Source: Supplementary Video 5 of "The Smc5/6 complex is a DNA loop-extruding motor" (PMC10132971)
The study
The authors purify the budding yeast (Saccharomyces cerevisiae) Smc5/6 protein complex and use single-molecule fluorescence imaging to test what it does on DNA. There are no cells: linear 48.5 kbp λ-DNA is tethered by both ends to a passivated glass surface in a flow cell, with ATP, usually at 30 °C.

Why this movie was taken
It follows labelled Smc5/6 on one DNA molecule over time. Cyan is DNA stained with Sytox Orange; red is Smc5/6 carrying an Alexa 647 dye on a SNAP tag (probably on subunit Nse4; not stated for this movie). The two colours were excited alternately. Right: the time-lapse of the DNA molecule. Left: a kymograph of the same recording, with position along the DNA vertical and time running left to right; it is fully drawn from the first frame, and a green vertical line with a clock marks the current time. The printed clock runs from 0.0 s to 32.0 s. No scale bar; exposure was typically 100 ms. A text label overlies the kymograph.

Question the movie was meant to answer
How does labelled Smc5/6 behave on the DNA over time, and does its position change?

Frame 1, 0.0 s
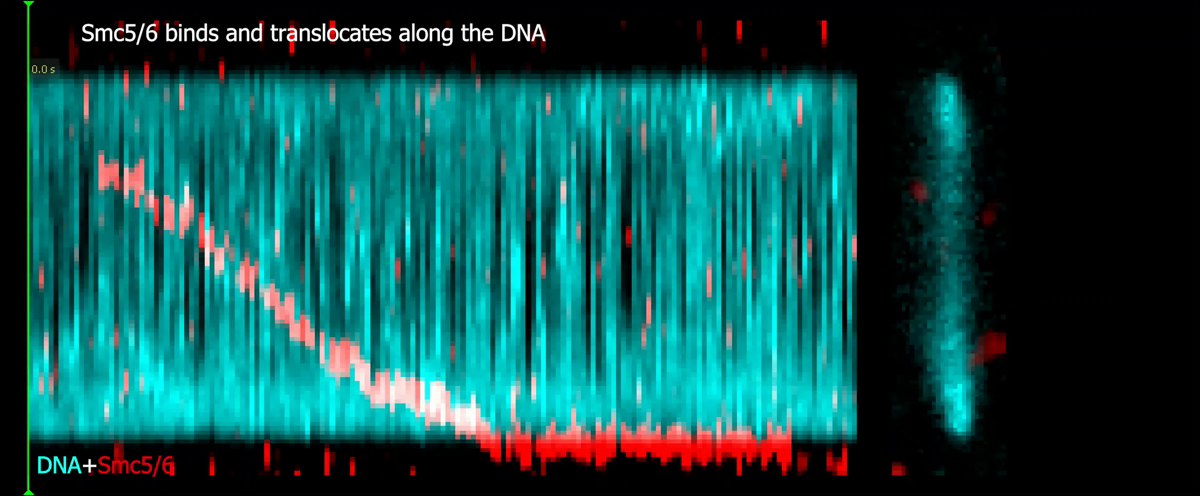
Smc5/6 is a ring-shaped ATPase of the SMC family, related to cohesin and condensin, and in cells it helps keep chromosomes intact during replication and recombinational repair. Its Smc5 and Smc6 arms are long coiled coils ending in ATPase heads, bridged by the kleisin Nse4. ATP binding and hydrolysis change the complex's shape and its grip on DNA. Here it meets one naked λ-DNA, with no nucleosomes or other proteins to guide it, so the test is what the complex does by itself: stay put, diffuse randomly, step in one direction, or reel DNA into a loop, as condensin and cohesin do in similar assays.

At 0.0 s the DNA has no clear Smc5/6 on it. The labelled spots lie beside it and are probably complexes in solution or stuck to the glass, or background. The DNA is brighter near its two ends and fainter between them, as expected if tethering restrains the ends while the slack middle fluctuates and blurs. No compact DNA spot suggests a loop. The kymograph, already drawn to the end, previews a complex that appears at about 3 s, away from the ends, and moves toward one tether; at the current-time line, that track has not begun.

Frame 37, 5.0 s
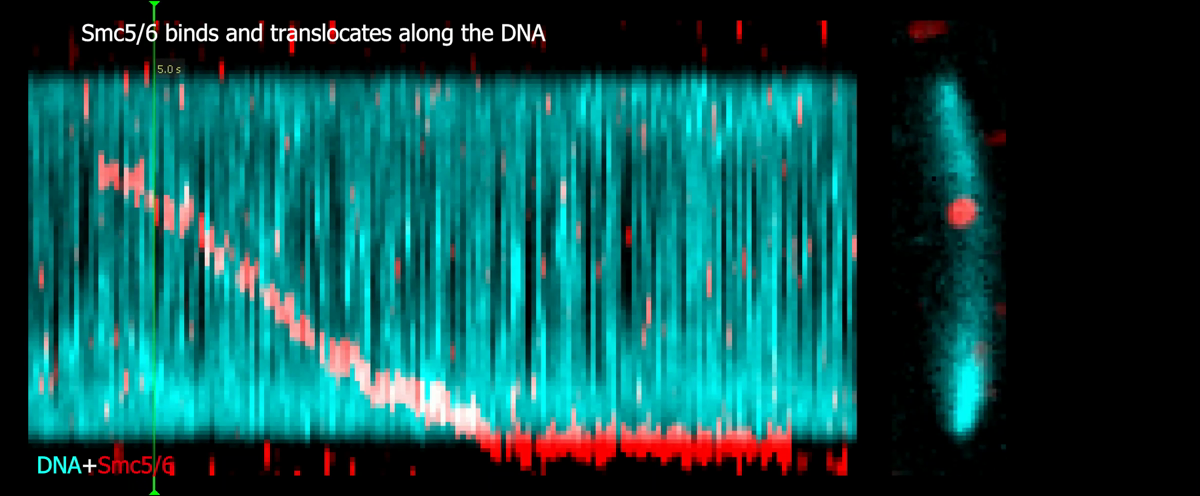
A Smc5/6 complex has landed on the DNA and begun to move. Earlier signals on or beside the DNA do not persist, so they are probably brief encounters or complexes passing in solution. At 2.8 s, one complex binds roughly a quarter of the way from one tether and stays. It moves with the DNA as the slack molecule sways sideways, which argues that it is held by DNA and not stuck to the glass.

The complex hardly shifts for about 1.5 s, then heads toward the far tether from about 4.4 s, reaching a bit more than a third of the way along by 5.0 s. The delay could be a slow loading or activation step. Directed stepping, probably driven by cycles of ATP binding and hydrolysis, would explain the move, but so short a shift could still be random sliding: in other work, Smc5/6 also diffuses along DNA, more freely as salt rises (PMC9756111). No DNA gathers under the complex, so it appears to travel along the DNA without reeling in a visible loop. Spot brightness fluctuates too much to tell one complex from two.

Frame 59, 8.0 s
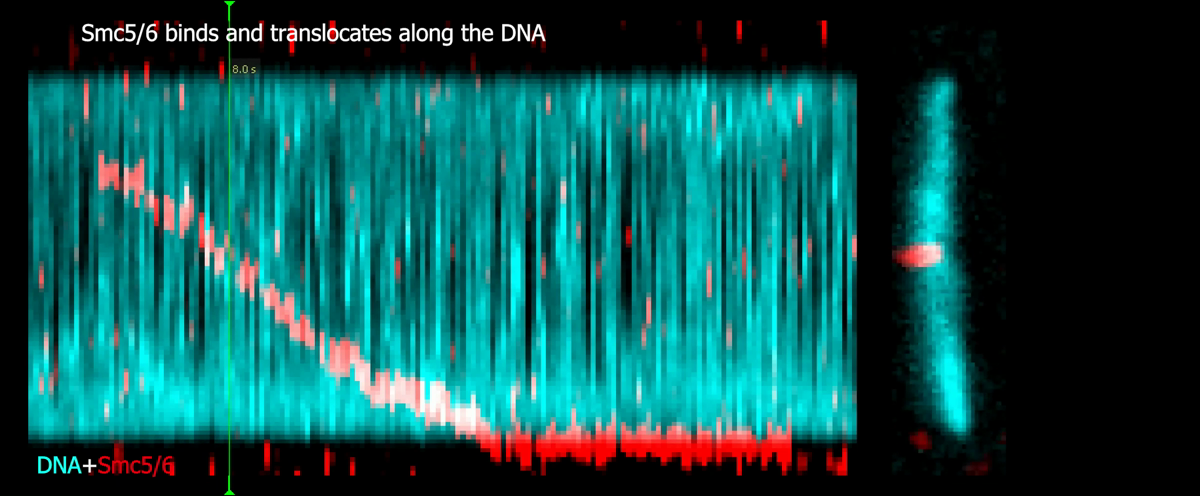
The bound Smc5/6 complex keeps working its way toward the far tether and is now near the midpoint of the DNA. It covers roughly an eighth of the DNA's length in 3 s, on the order of 2 kb per second if the DNA is evenly stretched, which it is not quite. Progress is uneven: the complex does not advance until about 6.4 s, then moves to near the midpoint by about 7 s. The slow phase could be a pause in its ATPase cycle, but thermal motion of the slack DNA also shifts the spot, so single steps cannot be read here.

Its label goes dark for single exposures at 5.2, 5.8 and 6.6 s and returns each time at or just ahead of the place it left. A blinking dye, or slack DNA swinging out of focus, explains this better than repeated release and replacement at one spot, so it is probably one complex holding on throughout. Other Smc5/6 signals touch the DNA near 6 s and are gone within a fraction of a second.

The net drift stays in one direction, strengthening the case for directed translocation over random sliding. DNA brightens beside the complex at times, as at 7.0 s, but this fades and recurs without growing, so it is probably slack DNA fluctuating, not a loop being enlarged.

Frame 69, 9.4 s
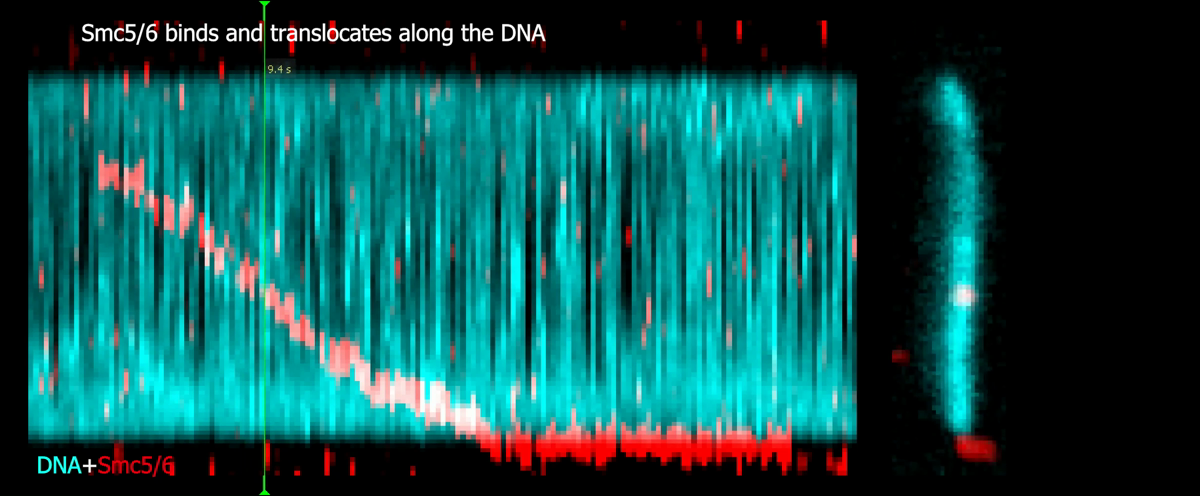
The Smc5/6 complex passes the midpoint and keeps heading for the far tether, reaching about 60% of the way along by 9.4 s. It covers roughly a tenth of the DNA in 1.4 s, or 3–4 kb per second if the DNA is evenly stretched. Jitter of the slack DNA shifts the spot by about 3% of the DNA's length, so over so short a time this pace cannot be told from the earlier one. Most of the shift comes by 8.4 s; a small apparent retreat at 9.0 s is no larger than that jitter, so it need not be a backward step.

The labelled signal fades at 9.0 s and is not clear on the DNA at 9.2 s, then returns at 9.4 s, further along the same path. The complex therefore probably stayed bound while its dye blinked or the slack DNA swung out of focus, as in the earlier dark exposures; release and replacement by another complex at that spot is less likely. DNA beside it brightens and thins without building up, so translocation without a visible loop still fits best, though ATP dependence is not tested here.

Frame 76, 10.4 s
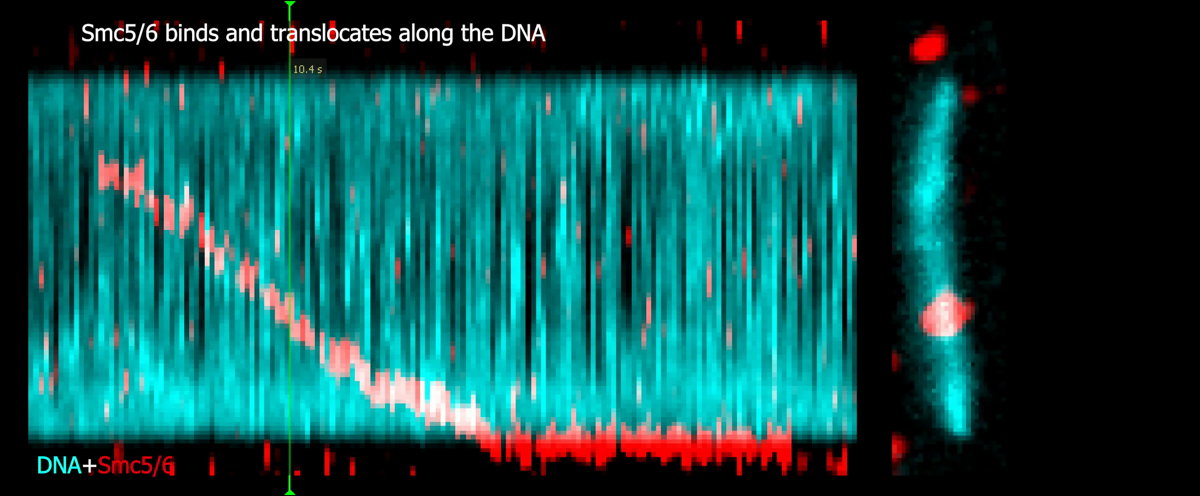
The Smc5/6 complex continues toward the far tether, going from about 60% to 66% of the way along the DNA in 1 s. That is roughly 3 kb per second if the DNA is evenly stretched, close to its average since 5 s. It holds still or moves slightly between exposures without any sustained reversal, which random sliding would be unlikely to produce over such a long run.

At 10.0 s the complex appears at the edge of the DNA, but it overlaps it again by 10.2 s. Because DNA and protein are excited alternately, the slack DNA can sway between exposures, so this need not be release. A second Smc5/6 signal touches the DNA nearer its middle at 9.8 s and is gone by 10.0 s, probably a failed or passing encounter. The tracked signal looks larger at 10.4 s; one frame cannot show that another complex joined. No growing DNA cluster accompanies it.

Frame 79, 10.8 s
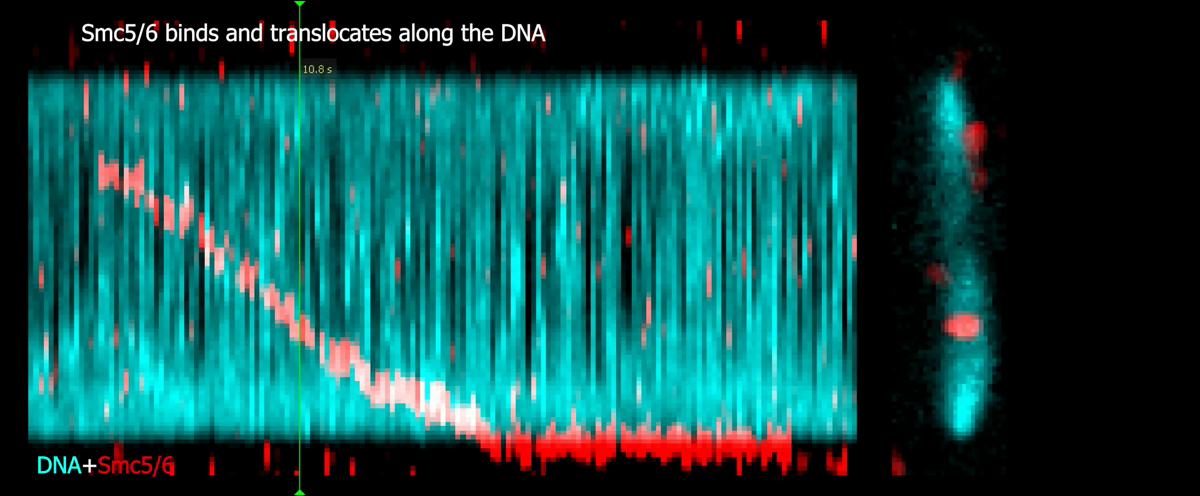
The Smc5/6 complex stays bound and edges toward the far tether, from about 66% to 69% of the way along the DNA. The shift appears by 10.6 s, and the complex is at about the same place at 10.8 s. So short a move is close to the positional noise of slack DNA. It fits the earlier pace of roughly 3 kb per second but shows neither a single step nor a real pause.

The large labelled signal at 10.4 s shrinks sharply by 10.6 s and partly recovers by 10.8 s. A second complex therefore probably did not join stably; a passing molecule or blur from motion explains the brief enlargement better. Other Smc5/6 signals lie at the DNA's edge by 10.8 s, but none has yet shown lasting binding. The DNA's middle thins at 10.8 s without a compact cluster forming at the complex, so there is still no sign of a growing loop.

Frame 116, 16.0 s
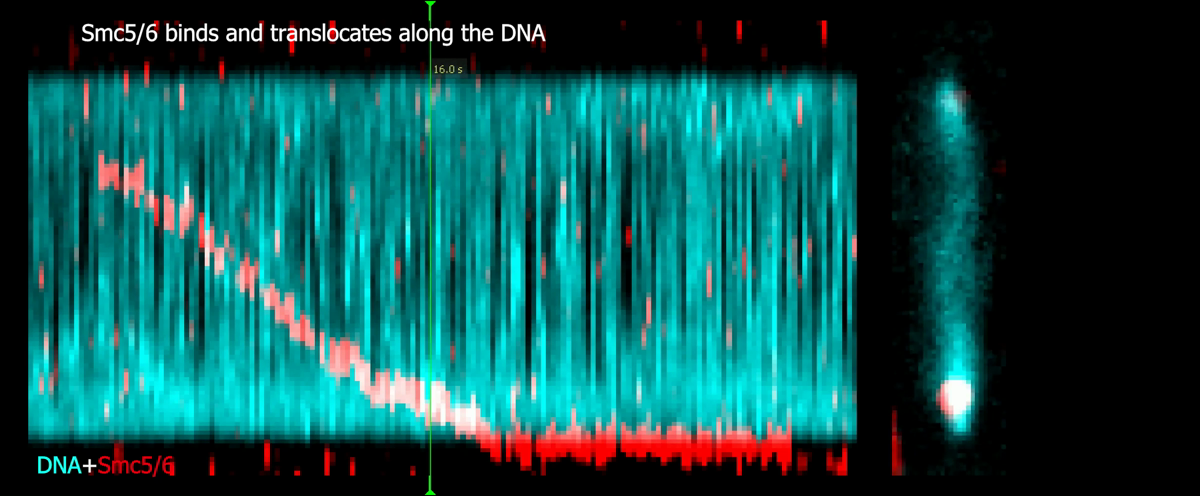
The Smc5/6 complex nears the far tether, moving from about 70% to 90% of the way along the DNA without a sustained reversal, but in bursts. Its label is dark at 11.4 s and back by 11.6 s, further along the same path, so it probably blinked. The complex then stays at about 77–79% from 11.6 to 13.0 s, jumps to 84% by 13.4 s, and slows again after about 14 s, to roughly 1.3 kb per second. From 10.8 to 14.4 s it averages about 2.3 kb per second if the DNA is evenly stretched. The halts may be pauses of the motor. DNA is brighter near this end, so each unit of length probably holds more base pairs, but weighting position by DNA brightness raises the late speed only to about 1.6 kb per second, so uneven DNA does not explain all of the slowing.

During the halt the labelled signal spreads sideways off the DNA at 11.6, 12.0 and 12.6 s, and is compact again by 13.4 s. Swinging slack DNA carrying the complex, or a passing second complex, could explain this. Closer to the tether the DNA has less freedom to sway, fitting the tighter spot later. The bright overlap at 16.0 s is not good evidence of a loop, since this end was already bright before the complex arrived.

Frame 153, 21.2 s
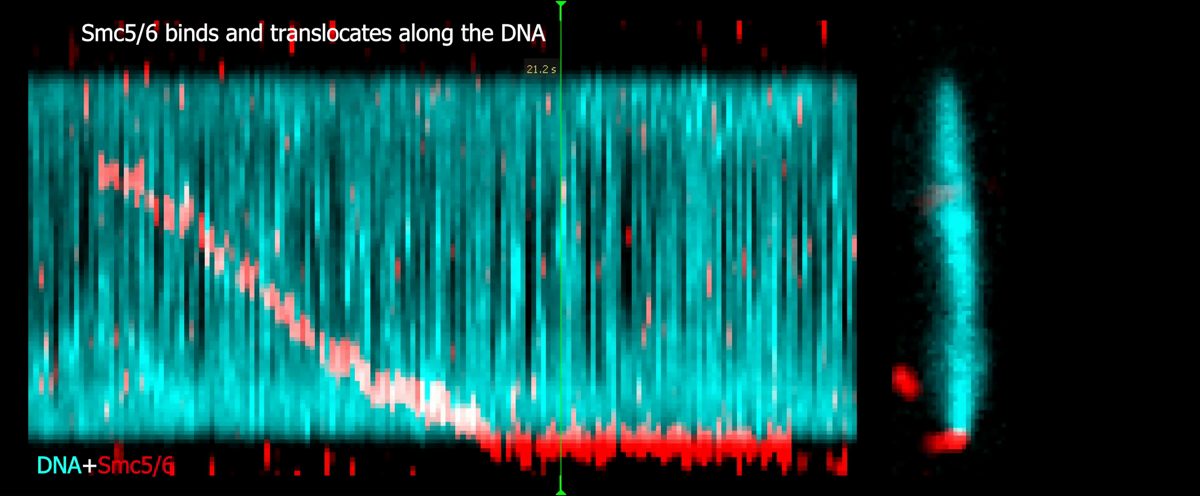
The Smc5/6 complex reaches the far tether and stops there, still held. It moves from about 90% of the DNA's length at 16.0 s to about 94% at 17.6 s and the very end by about 18.4 s, roughly 2.5 kb per second if the DNA is evenly stretched. The slow stretch before 16.0 s was therefore only temporary. The label goes dark for one exposure at 18.8 s and is back at the same place by 19.0 s, so the complex probably blinked there. It then stays at the end to 21.2 s, neither reversing nor leaving.

The surface attachment probably blocks further travel, since a ring enclosing DNA could not easily slip past it. In other work, Smc5/6 on DNA tethered at both ends holds on for minutes but leaves readily at a free end, as an enclosing ring should (PMC9756111). Sticking to the anchor or glass could also hold the complex, and this movie cannot separate these. Its signal lies slightly beyond the stained DNA, fitting an end position, though a small offset between channels could contribute.

No compact DNA cluster stays with the complex at the tether, which again argues against a stable, visible loop. Other Smc5/6 signals near the DNA at 16.8 s are gone by 17.6 s, so those are brief encounters.

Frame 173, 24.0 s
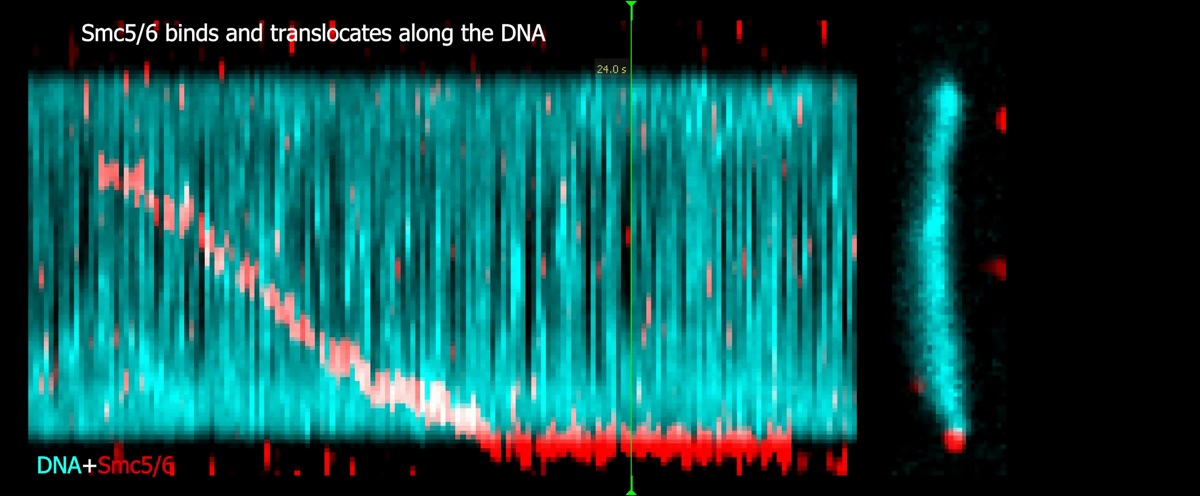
The Smc5/6 complex stays held at the far tether through 24.0 s, neither turning back nor releasing. The DNA beside it keeps moving: its middle bows to one side at 22.2 s, is almost lost in blur at 23.6 s, and bows to the other side by 24.0 s, yet the complex barely shifts. That fits a molecule stopped at the anchored end, where the DNA has little freedom, though sticking to the glass or anchor would look the same.

The wide bowing adds evidence against loop growth. A complex reeling in DNA from the tether would use up the slack, so the rest should tighten and sway less, with a bright DNA cluster growing at that end. The DNA near the complex is bright at 23.6 s, but its signal is spread along the molecule again by 24.0 s.

Other Smc5/6 signals, including one next to the opposite tether at 23.6 s, do not persist there, so they are probably passing complexes or brief contacts.

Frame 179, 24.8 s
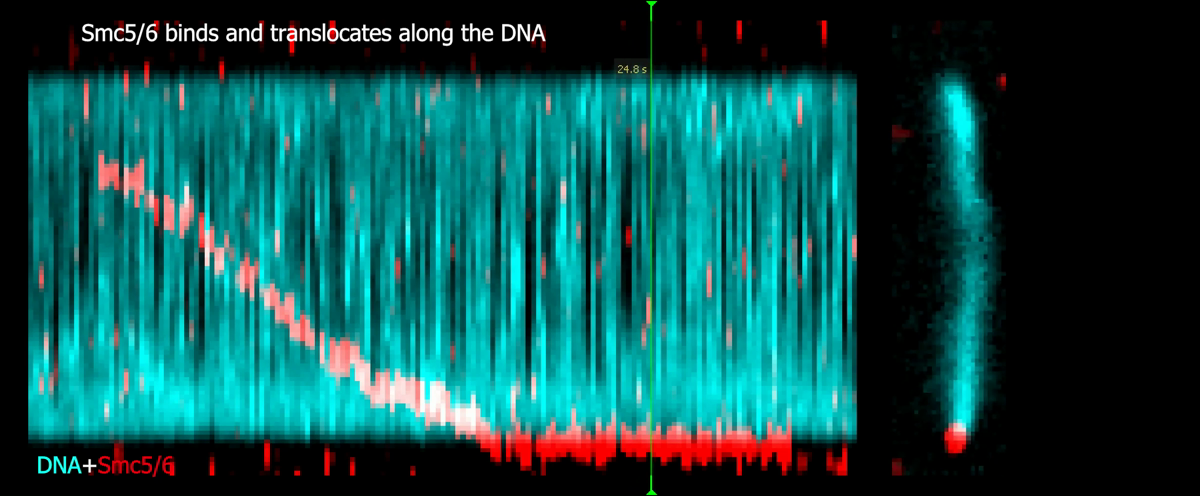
The first Smc5/6 complex stays held at the far tether while the rest of the DNA keeps swinging, bowing to the opposite side by 24.8 s. The DNA keeps its slack and no cluster grows at the complex, so there is still no sign of a loop.

Other Smc5/6 makes only brief contact. A signal touches the DNA about 85% of the way along at 24.2 s, a faint one lies at about 70% at 24.4 s, and a clearer one at about 63% at 24.6 s. None remains by 24.8 s. If these were one molecule, it would be moving away from the far tether at about 25 kb per second, roughly ten times faster than the first complex travelled. That is too fast for the same stepping, so it was probably a loosely held or nearby complex diffusing, or separate complexes hitting the DNA in turn. The contrast suggests that landing alone is not enough: sustained travel probably needs a more secure grip, perhaps DNA held inside the complex.

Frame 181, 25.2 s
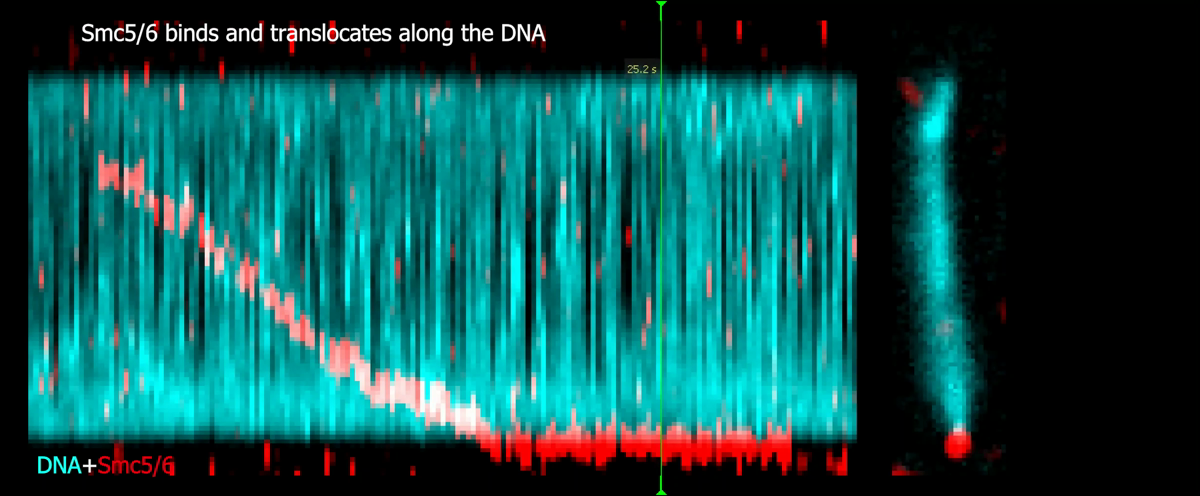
The first Smc5/6 complex remains held at the far tether, while the slack DNA swings back from its bow at 24.8 s, runs nearly straight at 25.0 s and leans to the opposite side by 25.2 s. The complex's signal spreads briefly sideways at 25.0 s and is compact again at 25.2 s, so this is more likely a passing molecule or motion blur than a second complex joining.

A bright patch of DNA forms near the opposite tether at 25.2 s, almost a full DNA length from the held complex. Thermal bending of slack DNA probably made it, because brightness near that end has come and gone throughout. A labelled signal lies beside the DNA there but does not clearly overlap it, so one frame cannot link it to the patch.

Another faint Smc5/6 signal overlaps the DNA about 70% of the way along at 25.2 s. The kymograph shows no lasting track starting there, so it is probably one more brief encounter.

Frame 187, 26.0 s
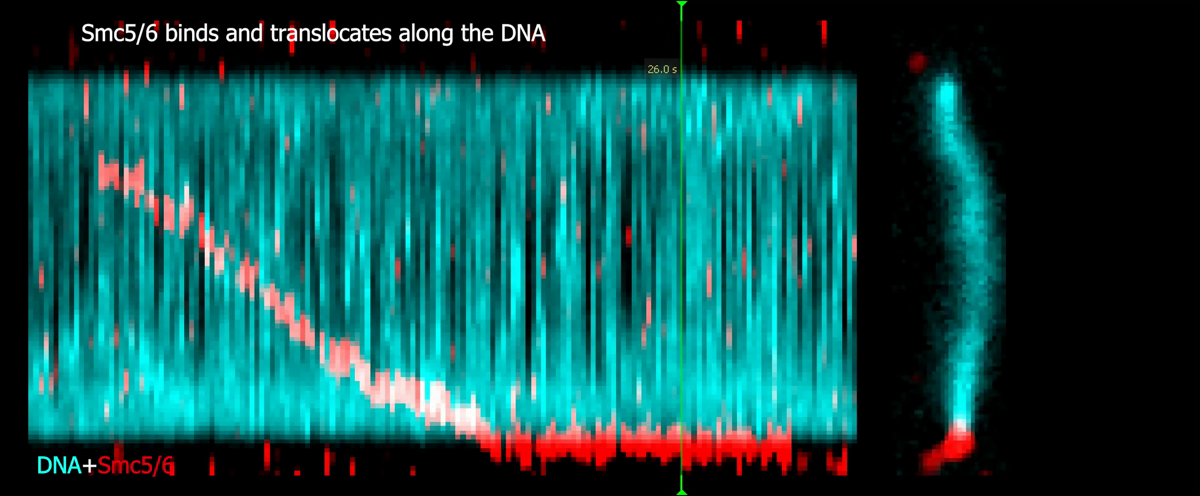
The first Smc5/6 complex stays held at the far tether, and the slack DNA goes on fluctuating without shortening. The bright patch near the opposite tether at 25.2 s has spread out by 25.4 s, and that end is dim by 25.6 s. It was therefore a passing thermal bend or bunching of slack DNA, not a loop held together by Smc5/6. By 26.0 s the DNA's middle bows widely to one side, so about 7 s after the complex arrived, it has not visibly used up the slack.

The faint Smc5/6 signal about 70% of the way along is still just detectable at the DNA's edge at 25.4 s, at nearly the same place, and gone by 25.6 s. That is another encounter too short to lead to travel. At 26.0 s the signal at the far tether stretches sideways off the DNA, probably because a second complex is passing or touching the glass there; one exposure cannot show stable joining.

